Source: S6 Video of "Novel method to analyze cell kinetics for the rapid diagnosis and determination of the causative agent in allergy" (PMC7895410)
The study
The authors film human white blood cells in a narrow chemotaxis chamber (EZ-TAXIScan) and measure how they move when exposed to patient serum, or to supernatant from lymphocytes cultured with a suspected allergen.

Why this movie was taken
It belongs to a cedar pollen dose series (0, 0.5, 5 and 50 µg/ml) and is the 0 µg/ml sample, the control without antigen. Lymphocytes from a subject with cedar pollen allergy, free of symptoms at sampling, were cultured for 48 h and the supernatant collected. The cells filmed are granulocyte-rich blood cells from a volunteer, unstained, under a transmitted-light microscope. Single panel. Cells are loaded in the well at the lower side and supernatant is added to the well at the upper side, giving a gradient 250 µm long; the observation space is 4 µm deep. The methods give one image every 2 min; the movie has 25 frames, with no printed clock or scale bar, so the time it covers is not certain.

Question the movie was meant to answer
How do the cells behave over time, in shape, position and movement, when exposed to supernatant made without antigen?

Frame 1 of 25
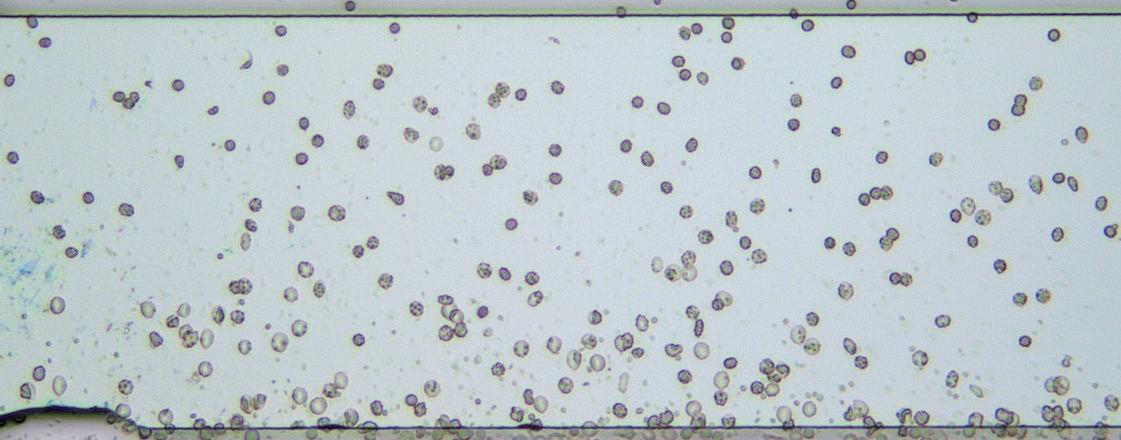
This chamber asks human blood granulocytes, mostly neutrophils with some eosinophils, whether they can sense a soluble cue and crawl toward it. In such cells, chemoattractant receptors (G protein-coupled) normally polarise the actin cytoskeleton: branched actin pushes a leading edge up the gradient while myosin II contracts the rear. Squeezed into a 4 µm gap, a responding cell should flatten, elongate and travel from the loading well toward the supernatant well. Here the supernatant comes from an allergic donor's lymphocytes cultured without cedar pollen, so it tests the cells' baseline response to whatever those lymphocytes release unprompted, plus the medium itself.

At this first time point no cell shows a clear front or tail, so migration has not visibly begun. The cells are densest beside the loading well, yet many already lie across the whole channel, so loading flow probably carried them there, though one frame cannot exclude earlier crawling. Most are round, about 8 µm wide, with knobbly outlines and dark spots. This fits residual red cells that have crenated (echinocytes) better than granulocytes, although granules and lobed nuclei could also look mottled. Smooth, pale bodies are probably uncrenated red cells, and the tiny particles platelets or fragments. Without stain, these identities remain tentative.

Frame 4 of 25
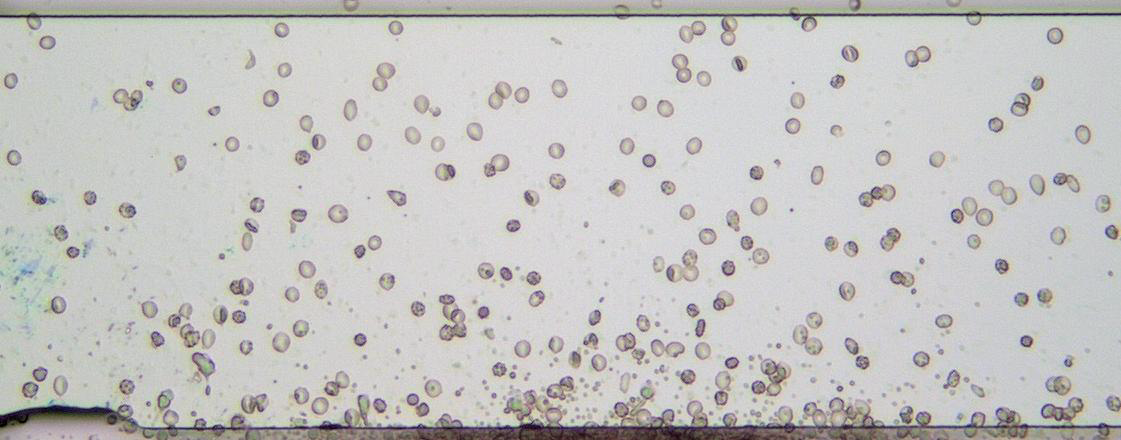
Most of the widely scattered cells are changing shape without migrating: they keep their positions while mottled, bumpy outlines give way to smooth pale discs, some with a fold or cup. This is how crenated red cells (echinocytes) relax to disc and cup forms, which strengthens that identification. The change comes first in cells nearer the supernatant well, mostly within the first one or two frames, while most nearer the loading well remain crenated. A solute spreading from the supernatant would fit; in other work albumin reverses crenation [PMC12346104], though pH or osmolarity could contribute. Neighbours differ within the same frame, so focus alone is unlikely to explain it.

The likely leukocytes are only now entering. By this frame granular, irregular cells have appeared beside the loading well, one elongated with a thin tail, suggesting polarised crawling up the channel. Tiny particles, probably platelets or fragments, also accumulate there. Some granulocytes may therefore move without added antigen, but direction is not yet established.

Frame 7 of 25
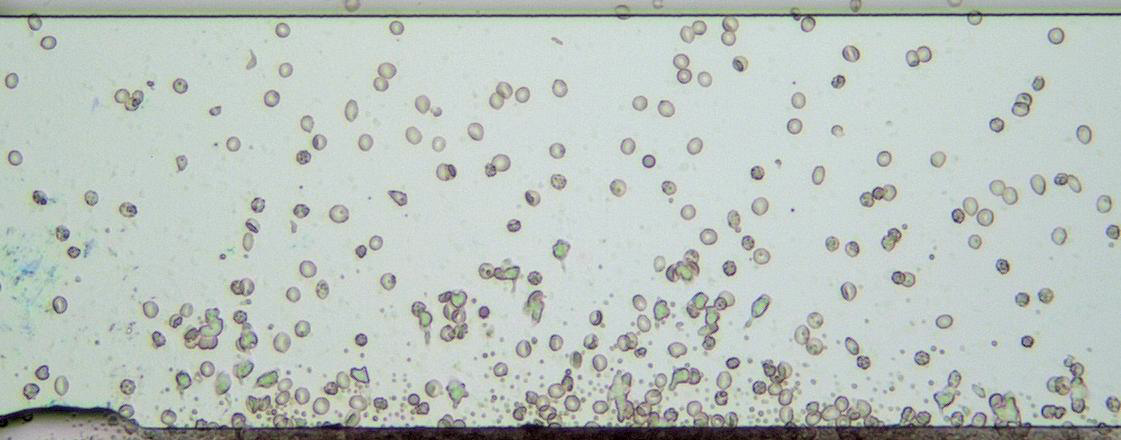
Leukocytes, probably mostly neutrophils, are now crawling out of the loading well in numbers, which confirms the motility suspected earlier. Since frame 4, a handful of irregular cells near the well has become dozens, and the leaders have crossed roughly two-fifths of the channel. If frames are 2 min apart, the front advanced about 10 µm/min, plausible for neutrophils. Nearby red cells mostly hold their positions, so bulk flow cannot explain this.

The cells are polarised: the leader has a broad, angular front toward the supernatant and a thin tail toward the loading well. This fits actin-driven protrusion with the rear being pulled in. Others point sideways or squeeze against red cells.

Antigen-free supernatant therefore permits movement. Chemokines released spontaneously by the cultured lymphocytes, or medium components, could guide it. However, cells entering from one side would also spread upward by random crawling, so true chemotaxis is not yet proven.

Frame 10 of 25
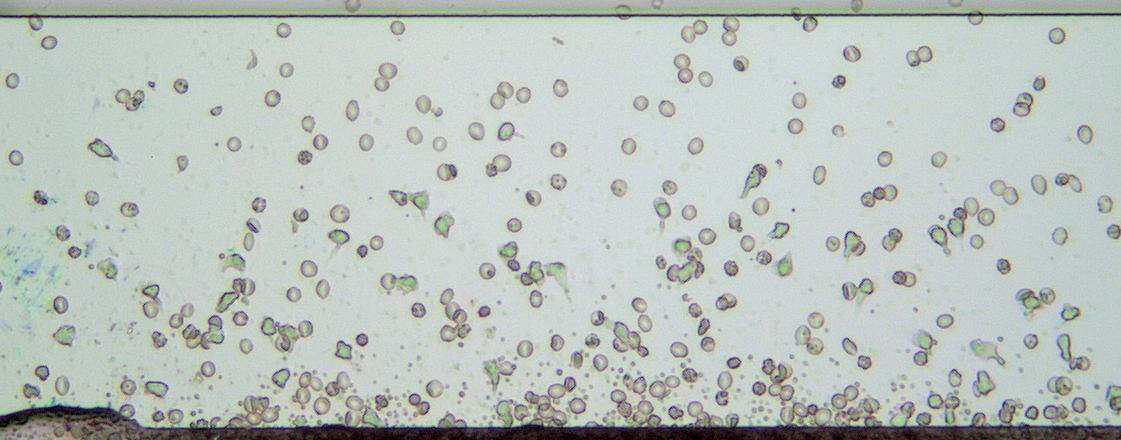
The leukocytes, probably mostly neutrophils, have gone from gathering near the loading well to dispersing as single migrating cells. The leaders are now about 70% of the way across, up from two-fifths. At 2 min per frame the front kept advancing at roughly 12 µm/min while more cells joined behind it.

Many cells show a broad front toward the supernatant and a thin tail toward the loading well, consistent with actin protrusion ahead and myosin-driven retraction of the rear. This shared polarity and steady advance favour directed movement over purely random crawling. Some leaders veer sideways, however, so guidance may be weak, and one-sided entry still biases the picture. A cue present without antigen, from the lymphocytes, the medium or leukocytes themselves (such as LTB4), could contribute.

Clusters near the well loosen as cells squeeze past red cells and jostle some aside, while red cells elsewhere stay put. A few crenated red cells also smooth, so that slow, separate shape change continues.

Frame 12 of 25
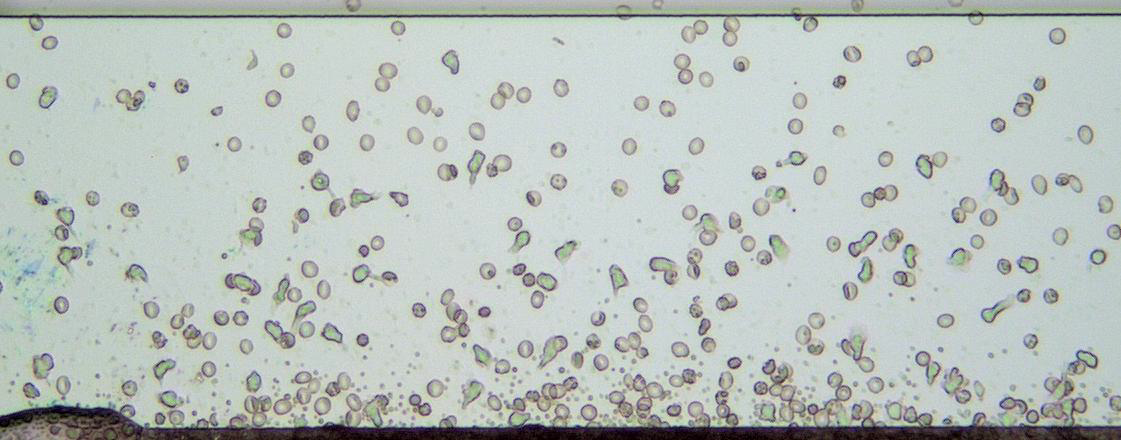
The leukocytes, probably mostly neutrophils, keep crawling toward the supernatant, but individually rather than as an even front. The leading cell went from about 70% to 90% of the way across, veering sideways before heading straight on, roughly 11 µm/min toward the supernatant if frames are 2 min apart. Another leader on the flank advanced, then slowed and rounded as its tail shortened. Others drift sideways in mid-channel, so directional bias persists without antigen but varies from cell to cell.

Contact with red cells now shapes their paths. Several leukocytes press around a red cell, then move past with it still joined to the tail, deforming or dragging it. The uropod, the adhesive rear where myosin II contracts, probably holds on.

Near the loading well, several leukocytes briefly ringed a tiny particle, then separated by this frame. Local attraction, for example by LTB4, is possible, but so is crowding; sustained swarming is not evident.

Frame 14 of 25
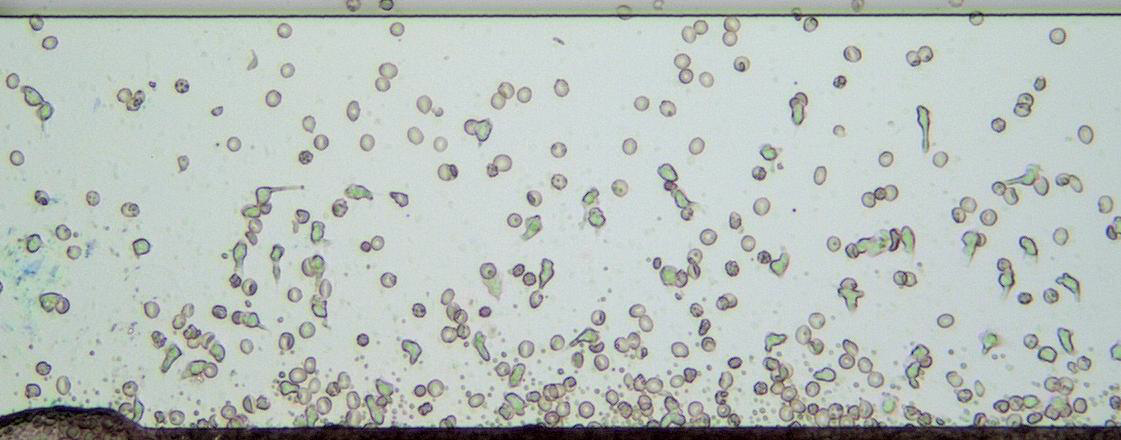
The leukocytes, probably mostly neutrophils, can complete the crossing without antigen. The earlier leader reached the edge of the supernatant well and is now gone from the channel, and a new cell body just past that edge is probably it.

Behind it, speed varies cell by cell. On one flank, a follower covered about a quarter of the channel (some 15 µm/min if frames are 2 min apart) and caught the stalled leader there, so that cell's stop probably reflects its own state more than a missing cue.

Front and rear can also fall out of step. One mid-channel cell crawled over a tiny particle, probably a platelet or fragment, that has sat in the same spot since the first frame, then turned sideways. Its long straight tail now ends on that particle, so its uropod probably stuck there while the front pulled on. Nearby, leukocytes press against red cells and one another, and several now line up in contact. This could reflect crowding or local attraction, but two frames cannot show whether it lasts. Most tails still trail toward the loading well, so the directional bias persists.

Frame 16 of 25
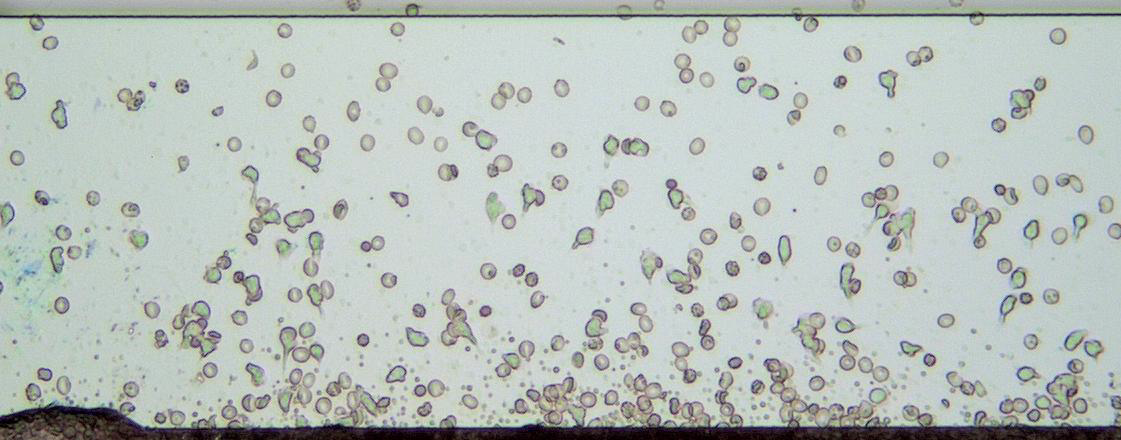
The leukocytes, probably mostly neutrophils, still move toward the supernatant, but no new cell completes the crossing. Several now lie about four-fifths of the way. Some steady followers got there at about 10 µm/min (if frames are 2 min apart), while the long leader turned sideways before heading on. The flank pair separated, one cell drifting sideways and the other slightly back. Guidance without antigen therefore looks permissive rather than strict.

The stretched mid-channel cell supports the anchored-tail idea: its body kept moving while the tail tip stayed on the particle, then the tail let go and swung behind it toward the loading well. The particle remains exactly where it was before the cell came, so the cell gave up its grip rather than tearing the particle loose. Myosin II contraction and integrin release probably freed the rear; in other work, blocking myosin II leaves neutrophils elongated with unretracted rears [PMC9630475].

The contacting row of leukocytes has loosened, and another clump formed and partly dispersed, which favours transient collisions over swarming. A group nearer the loading well persists, tangled with red cells, so local attraction is not excluded.

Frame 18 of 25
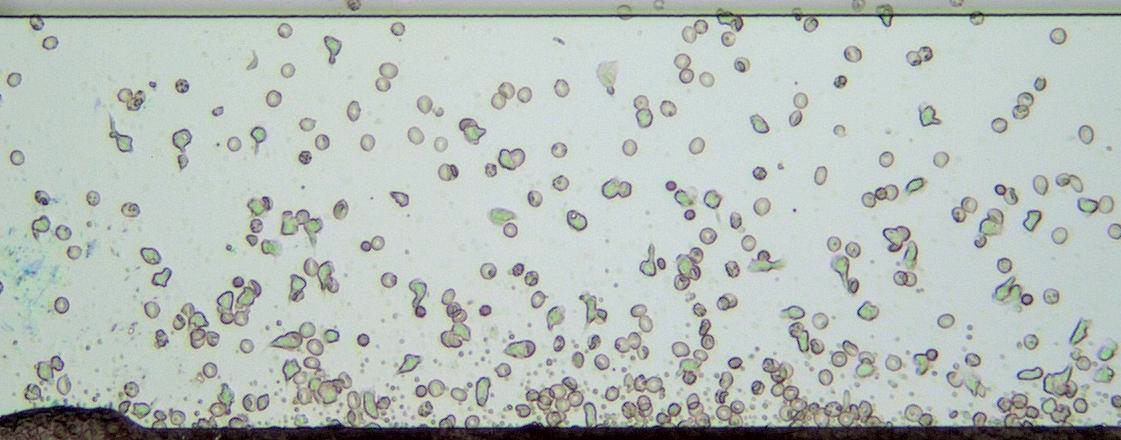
The leukocytes, probably mostly neutrophils, reach the supernatant well again without antigen, while others turn away from it. Two cells that were about four-fifths across now lie at its edge, but a neighbour beside one of them fell back by roughly 20 µm. Another crawled mainly sideways at roughly 13 µm/min (if frames are 2 min apart), and one on the flank now heads toward the loading well, its tail pointing to the supernatant. Motility is therefore intact where direction fails, perhaps because the cue is shallow or competes with signals from other leukocytes.

Other cells ran straight at 15 µm/min or more, one spreading a thin, fan-shaped front, probably a lamellipodium. The cell that had freed its anchored tail first became compact, almost stationary, then advanced with a new short tail, suggesting that it rebuilt its front and rear.

The persistent clump near the loading well has lost most of its leukocytes and is now largely red cells, so it did not grow into a swarm. Other leukocytes gather in contact close beside it, however, so local attraction remains possible.

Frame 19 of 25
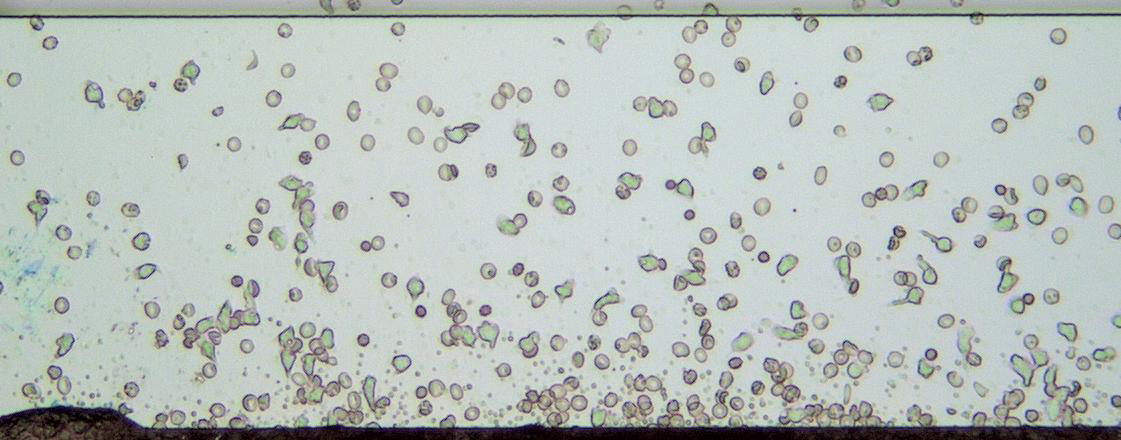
The leukocytes, probably mostly neutrophils, keep leaving for the supernatant well without antigen. Two cells at its edge and one just short of it have gone from the channel, and cell bodies now lie just beyond the edge. The fan-fronted cell follows at about 12 µm/min (if frames are 2 min apart).

On the flank, a cell joined by its tail to a misshapen red cell has left, and the red cell stays in place. Its uropod therefore let go, and the leukocyte is probably the one now much closer to the supernatant, having covered some 20 µm/min. The neighbour that had turned back probably also resumed the climb, suggesting a temporary loss of direction, though identities are uncertain over one step.

Nearer the loading well, leukocytes have pressed into a row. One has apparently moved backward and stays joined to a red cell by a pale strand, which could be its own stretched tail or drawn-out red cell. Others line up in a column. Contacts thus re-form soon after they break, whether by collision, local attraction or following.

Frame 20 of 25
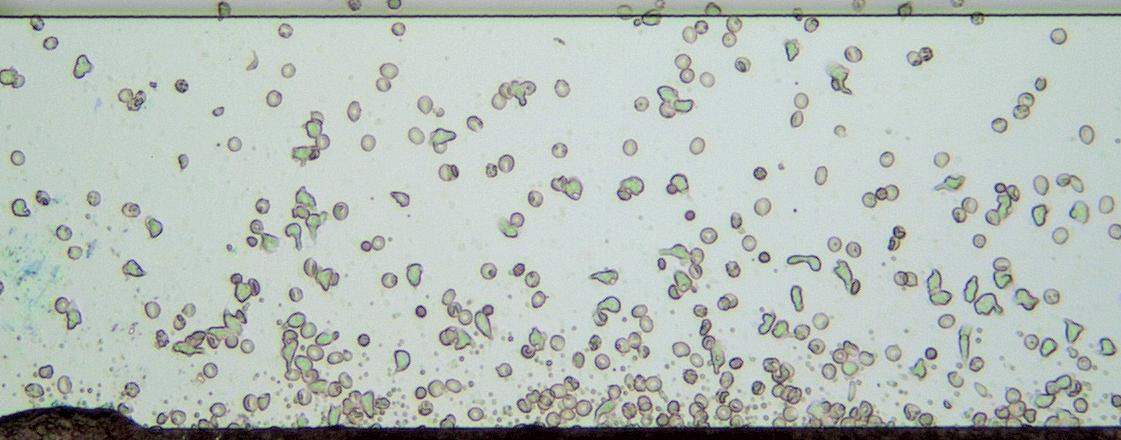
The leukocytes, probably mostly neutrophils, are still repolarising between steps while others complete the crossing. The fan-fronted leader has probably veered sideways to reach the supernatant well's edge, where a new cell body lies. The flank cell that had left its red cell behind has probably crossed too, at roughly 20 µm/min if frames are 2 min apart.

In mid-channel on one flank, three cells with long tails, two of them trailing toward the supernatant and so facing the wrong way, no longer show those tails. The cells now there are broader, and two touch. Tail retraction, probably by myosin II contraction with loss of adhesion, would let such cells form new fronts, although identities are uncertain over one step. A neighbour moved mainly sideways at about 10 µm/min as its broad, pale rear narrowed to a short tail. Guidance without antigen thus remains loose.

Another leukocyte has squeezed between red cells, and the creased red cell beside it is round again, suggesting elastic recovery. Nearer the loading well, the row remains tangled with red cells, so this contact outlasts a single step, though the group is not clearly growing.

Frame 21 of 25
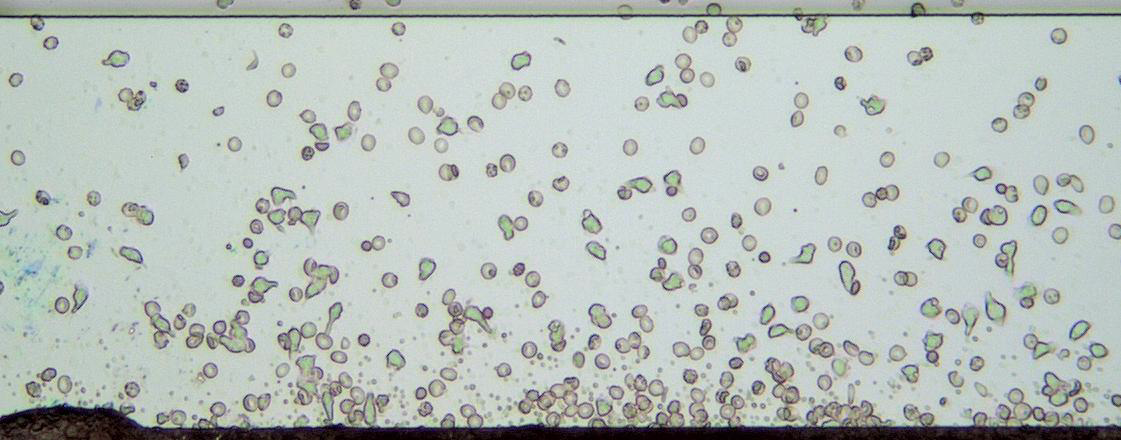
The leukocytes, probably mostly neutrophils, are breaking contacts and picking individual headings. The row nearer the loading well has partly come apart: its outermost cell has probably crawled off sideways and slightly toward the supernatant (about 10 µm/min if frames are 2 min apart), its tail trailing behind. The other two stay pressed together and make no headway, so this contact lasts but recruits no one. Elsewhere a second leukocyte has joined one wedged between red cells.

Near the supernatant well, a leukocyte has pulled free of two red cells and climbed about 18 µm, leaving them rounded, which fits uropod release and elastic red-cell recovery. Of two cells closer to the well, one has reached its edge while the other has apparently moved back, leaving a red cell behind. Similar speeds in different directions suggest that motility stays strong without antigen while guidance remains loose, even close to the source.

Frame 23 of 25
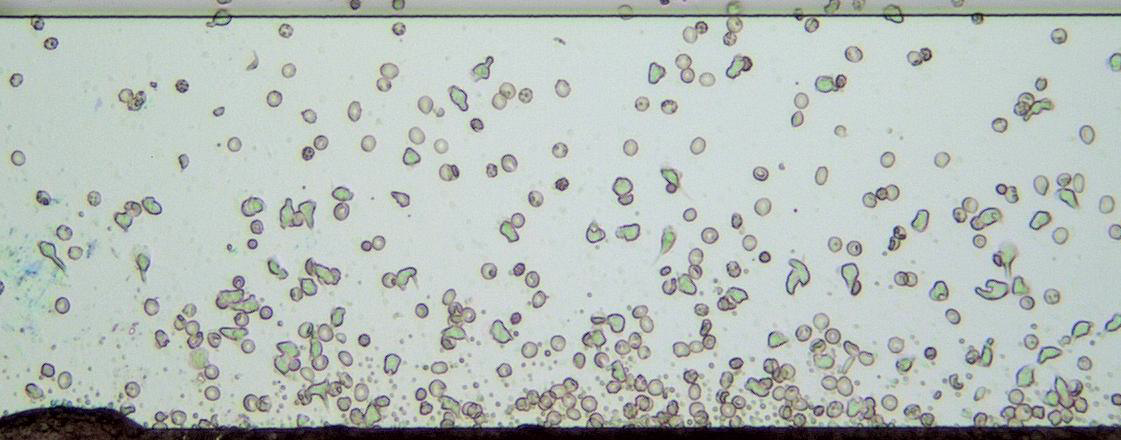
The leukocytes, probably mostly neutrophils, keep crossing without antigen, yet as a population they are losing their forward bias. Moving cells still crawl at a median of about 7 µm/min (if frames are 2 min apart), but net progress toward the supernatant is now about a tenth of their step length, against about four-tenths in mid-movie. Two cells reached the supernatant well's edge: one probably then slid along it, while the other probably turned back into the channel, since a cell now lies nearby with its tail toward the supernatant. Lower down, a pair also split: one cell headed toward the loading well at roughly 10 µm/min, its tail pointing at the supernatant, the other sideways and slightly back. A flattening gradient or desensitised receptors could explain this, but neither is measured.

The red cells have begun to reverse their first change. In the third of the channel nearest the supernatant well about half are spotted again, up from about a third at frame 18, so some have re-crenated without moving. Loss of whatever smoothed them would fit, as would energy depletion or contact with the chamber wall.

Nearer the loading well, a leukocyte wedged between red cells deformed one as it climbed past, about 35 µm in all, and the released red cell is round again. The pair that had stayed pressed together has separated, and one member now touches a different leukocyte, so sustained swarming looks still less likely.

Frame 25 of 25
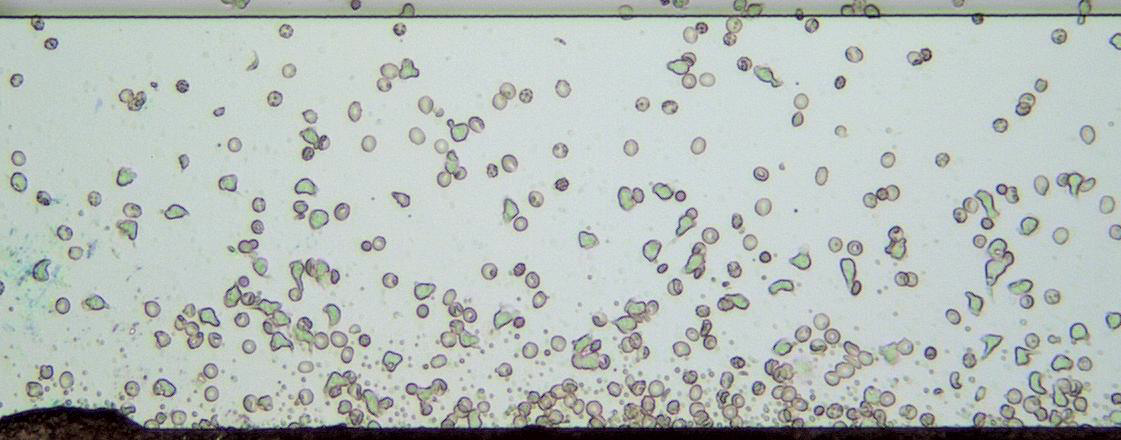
The leukocytes, probably mostly neutrophils, end the movie nearly as motile as before but with little shared direction. Moving cells still cover a median of about 6-7 µm/min (if frames are 2 min apart), yet steps away from the supernatant are now almost as common as steps toward it. Individuals still succeed: one pulled free of a red-cell cluster and climbed to the supernatant well's edge at roughly 13-17 µm/min, leaving the red cells in place. Another left its red cell and ran sideways at roughly 9-11 µm/min, close to that well yet not entering it.

Nearer the loading well, a cell briefly trailed a long, straight tail toward the supernatant as its body moved away, then the tail disappeared. An adherent uropod released by myosin II contraction would again explain this. A neighbour stays tethered to an unmoved red cell. One trio separated while another compact clump formed, so contacts remain transient.

Red cells near the supernatant well go on re-crenating, about three-fifths of them now spotted. This and the fading bias could both mean that the original gradient is running down, but that is a guess. Supernatant without antigen therefore supports sustained crawling with loose guidance, and any antigen effect must exceed this baseline.

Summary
Human blood leukocytes, probably mostly neutrophils, crawl by protruding an actin-rich front and contracting a sticky rear, the uropod. The times below assume 2 min per frame.

At 0 min the channel held mostly round, stationary cells about 8 µm wide, best read as crenated red cells. By 6 min many had smoothed into discs, and the first irregular leukocytes had emerged from the loading well. The leukocyte front was two-fifths of the way across at 12 min, 70% at 18 min and 90% at 22 min, advancing at roughly 10–12 µm/min, with tails mostly trailing toward the loading well. The first cell probably entered the supernatant well by 26 min.

From about 34 to 48 min cells continued to cross, but others turned sideways or reversed, and from about 38 min the population's forward bias faded while its speed held at about 7 µm/min. The number of leukocytes beyond mid-channel stopped rising at about 34 min, at roughly 20. Leukocytes repeatedly gripped, deformed and released red cells, and their clumps mostly dispersed. Late on, some red cells near the supernatant well crenated again.

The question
Without antigen, the leukocytes go from absent or unrecognised in the channel (frame 1) to polarised, crawling cells (frames 4–10). Some cross the full gap (frames 12–14 and 18–25), while others wander, reverse or stall. Their shapes change constantly: broad fronts, fans, long anchored tails and brief rounding.

The movie answers clearly how the cells behave in shape, position and movement, although speeds depend on the uncertain frame interval. It answers only partly why they go where they do. Early shared polarity favours guidance, but one-sided entry also makes random crawling look directed. It cannot by itself show what antigen adds. In the companion movies, the 0.5 µg/ml sample gains more cells beyond mid-channel (about 40, still rising at the end), and the 50 µg/ml sample far more (over 100 from about frame 10). Early forward bias per moving cell is not clearly higher at 50 µg/ml, so there the difference lies mainly in how many cells migrate. Unequal loading could contribute.

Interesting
1. Red cells lose their crenations first near the supernatant well (frames 1–4), and some regain them there late (about a third spotted at frame 18, three-fifths at frame 25). A spreading solute, perhaps albumin, which reverses crenation in other work [PMC12346104], could cause the smoothing; its dilution, energy depletion or wall contact could cause the return. The shape changes are fairly certain, their causes uncertain: red cells in the 0.5 µg/ml movie stay mostly crenated, so ordinary medium is not a sufficient explanation. Test fresh medium, matched albumin, pH and osmolarity, with a dye to track diffusion.

2. Leukocytes hold objects by their rears. Red cells are stretched and round up after release (frames 12–25), and one tail stayed fixed to a tiny particle that had been stuck there since frame 1, then let go (frames 14–16). This suggests uropod adhesion, though trapping in the 4 µm gap could contribute. Contact is fairly certain, the adhesive mechanism a guess. Test deeper chambers, integrin-blocking antibodies and labelled uropods.

3. Direction loosens while speed persists. Net forward progress is about four-tenths of step length in frames 10–19 and 0.1–0.2 in frames 20–25. A flattening gradient, receptor desensitisation or signals between leukocytes such as LTB4 could explain it. The trend is moderately certain, because cells were linked automatically at long intervals; the cause is unknown. Compare tracks with supernatant in both wells, medium alone, renewed gradients and LTB4-receptor blockade.

